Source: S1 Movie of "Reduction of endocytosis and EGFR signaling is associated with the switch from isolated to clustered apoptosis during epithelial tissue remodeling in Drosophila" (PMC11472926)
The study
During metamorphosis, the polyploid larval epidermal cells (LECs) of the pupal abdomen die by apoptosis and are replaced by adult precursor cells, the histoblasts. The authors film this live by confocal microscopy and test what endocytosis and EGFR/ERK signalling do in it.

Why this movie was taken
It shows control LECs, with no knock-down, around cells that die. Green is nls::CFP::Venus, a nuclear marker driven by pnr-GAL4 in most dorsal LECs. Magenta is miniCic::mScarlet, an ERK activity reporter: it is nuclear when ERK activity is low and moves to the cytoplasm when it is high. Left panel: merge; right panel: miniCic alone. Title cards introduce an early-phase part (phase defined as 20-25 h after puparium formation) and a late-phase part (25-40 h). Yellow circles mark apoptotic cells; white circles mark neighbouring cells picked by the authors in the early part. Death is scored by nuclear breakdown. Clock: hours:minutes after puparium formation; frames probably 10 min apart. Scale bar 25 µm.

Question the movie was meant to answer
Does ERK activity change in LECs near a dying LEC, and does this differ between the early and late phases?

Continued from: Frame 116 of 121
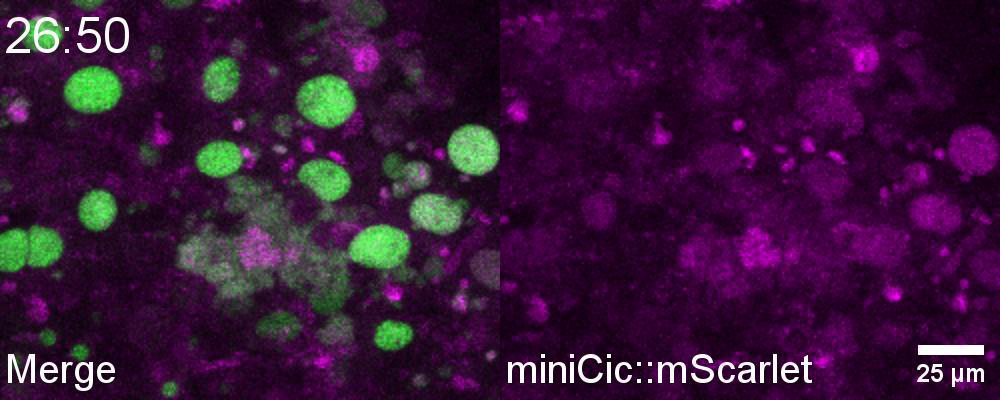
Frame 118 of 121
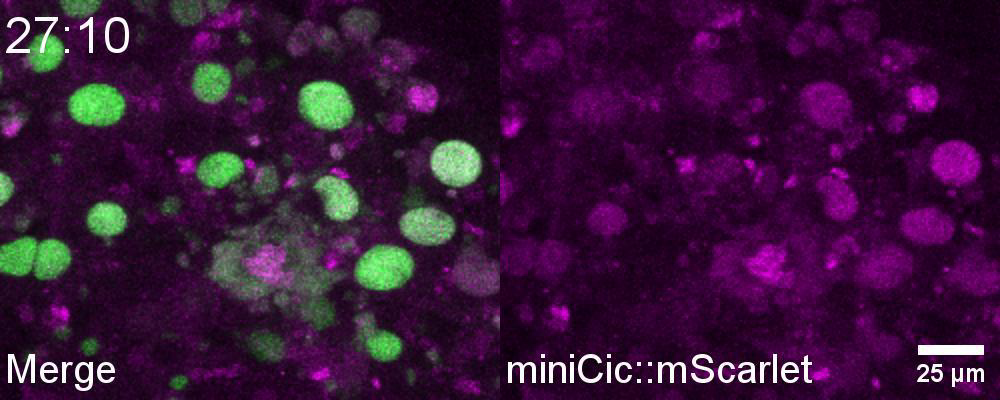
ERK activity is falling again in LECs around the death site. The LEC with the bean-shaped nucleus, just above and to the right of the remains, and the one to the left return to about their 24:40 level of nuclear miniCic, after losing more than half of it by the time the cluster died. The large upper LEC recovers only partly, the upper of the two farther-right LECs brightens strongly, and the large right-hand LEC barely changes. Their nls::CFP::Venus does not rise in parallel, so focus alone is unlikely. Some late-phase LECs therefore complete an ERK pulse of about 1.5 hours, much like the early one; what is missing is a pulse among the six nuclei that died.

The dead mass keeps contracting, from about 65-70 to 50-60 µm across, as its upper lobe and left edge withdraw around the miniCic-rich clump. Nuclei on the left and far right still move inward, consistent with gap closure. The bean-shaped nucleus is now a crescent, hollowed on the side facing the remains, probably by local pressure or pulling; it retains its marker, so this is not yet death.

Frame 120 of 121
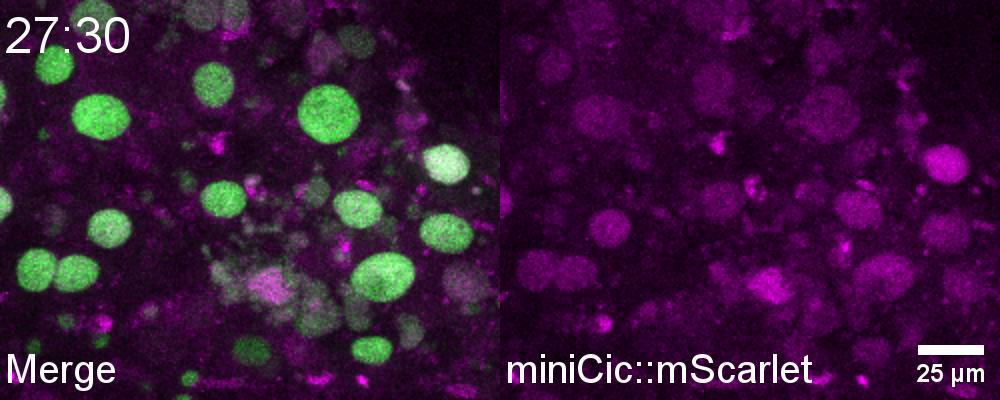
The dead mass is now breaking into apoptotic fragments. Its hazy upper part thins into scattered granules, while rounded bodies separate on the side toward the large right-hand LEC. The miniCic-rich clump stays in place and becomes more compact, which still fits a hemocyte holding remains but does not establish it.

The crescent nucleus fills out into an oval within 20 minutes and keeps both reporters. Its hollow was therefore reversible deformation, probably from pressure or pulling by the contracting mass, and not early death. It also shifts about 8 µm away from the remains, as does the lower of the two farther-right LECs, while the left-hand pair moves about 8 µm inward, so closure is uneven. The upper farther-right LEC moves inward, and its nucleus becomes smaller and richer in miniCic.

ERK recovery is not uniform either. The left-hand pair and the LEC to the left gain nuclear miniCic, but the upper LEC, only partly recovered, and the lower farther-right LEC dim again by 27:30 with strong nuclear marker. ERK may be rising again in them. The upper nucleus also enlarges by about 30%, which could dilute miniCic, though its marker falls only 5%.

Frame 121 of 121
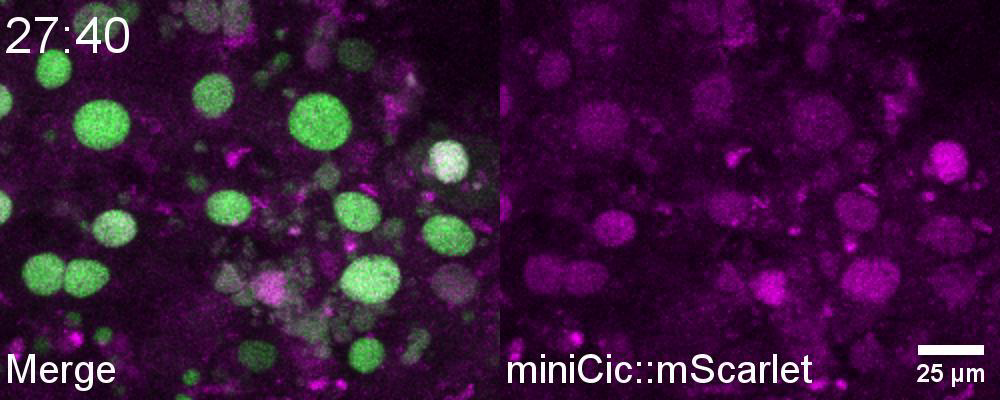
ERK activity is diverging among LECs around the disintegrating mass. The large right-hand LEC regains strong nuclear miniCic, so its ERK is probably falling, while the oval nucleus just above it, formerly the crescent, dims with its marker intact. The upper LEC stays low. One 10-min step cannot establish a new pulse.

Gap closure continues: the large right-hand nucleus moves about 4 µm and the left-hand pair 3-4 µm toward the remains. The dead mass crumbles further around the persistent miniCic-rich clump. The upper farther-right LEC is rounder and compact, still strongly nuclear for miniCic, with marker haze growing around it, possibly an early leak and next death, but the movie stops here.

Overall, one early death was surrounded by a transient ERK pulse, whereas six late nuclei collapsed together without one. All eight uncircled late LECs that could be followed nevertheless lost about half or more of their nuclear miniCic around these deaths, and most regained it. Survivors thus pulsed in both examples, and if the six shared one cytoplasm they may count as one death. The movie is compatible with losing the pulse permitting clustered death but does not prove it.

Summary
The pupal epidermis removes larval epidermal cells (LECs) by apoptosis while the remaining sheet closes each gap. Active ERK drives miniCic out of the nucleus, so an emptied but intact nucleus reports signalling.

In the early part (from 20:30; later times assume 10-min frames), LECs lost nuclear miniCic in a sweep from left to right, half-emptying between about 21:10 and 22:00, while the circled LEC stayed miniCic-rich. Its nucleus began to leak at about 21:50 and its body fragmented by about 23:10. Most responding LECs then regained nuclear miniCic, each nucleus staying below half-level for about 1-1.5 hours. Some nuclei then shifted toward the remains.

In the late part, six circled nuclei kept moderate miniCic from 24:40, packed into two trios, then leaked nls::CFP::Venus almost together at 26:00-26:10. By 26:40 their edges were gone. The mass contracted and was fragmenting by 27:30, while several surrounding nuclei moved inward. The surrounding, uncircled LECs lost nuclear miniCic, mostly lowest around 26:00-26:30, and most regained it.

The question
Partly. Early neighbours show a clear, transient ERK rise: compare frame 22 with frames 50-54 (miniCic lost from intact nuclei) and 59-61 (miniCic regained). In the late part, none of the six nuclei emptied its miniCic before breaking down together (frames 83-112); the loss at frames 113-114 follows nuclear breakdown. Their starting level, as displayed, was similar to that of the early responders, so an equal rise should have been visible. Among cells that die together, the pulse is missing, as the authors propose.

However, the LECs around the late cluster did respond: all eight that could be followed lost about half or more of their nuclear miniCic, and seven regained at least half of that loss (frames 103-121). The contrast shown is therefore between LECs that pulse and survive and LECs that do not and die, more than a general loss of the response. There is one example per phase, a second late death near the upper LEC complicates the source, and nothing tests whether losing the pulse causes clustering. EGFR itself is not measured.

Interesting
1. The six late nuclei shifted and broke down within one continuous haze that retracted as a single body (frames 112-116); four nuclei do much the same in the *shi* TS part of S2 Movie. LECs may have fused, as larval epidermal cells do around wounds (PMC479041), so one shared cytoplasm, not six decisions, would explain the synchrony, and the true neighbours would be the cells that pulsed. Moderately sure; overlapping cells remain possible. Test with a membrane or junction marker, and by photoactivating a cytoplasmic protein in one cell.

2. Early neighbours began raising ERK 20-30 min before the LEC's nucleus leaked (frames 47-51), and the order of response followed position across the field, not distance from that cell. The doomed cell may signal before visible death, or a wave from elsewhere may have swept past it. Timing is fairly sure, cause unknown. Film a caspase sensor with miniCic over a wider field; block caspases or ligand release in single LECs; laser-cut junctions to test tension.

3. A miniCic-rich, marker-poor body sat at the late death site from about 26:00 and persisted, compacting, while the remains crumbled (frames 111-121). It could be a hemocyte lacking pnr-GAL4 and engulfing remains, or dense debris. Low confidence. Label hemocytes, then ablate them and measure clearance.

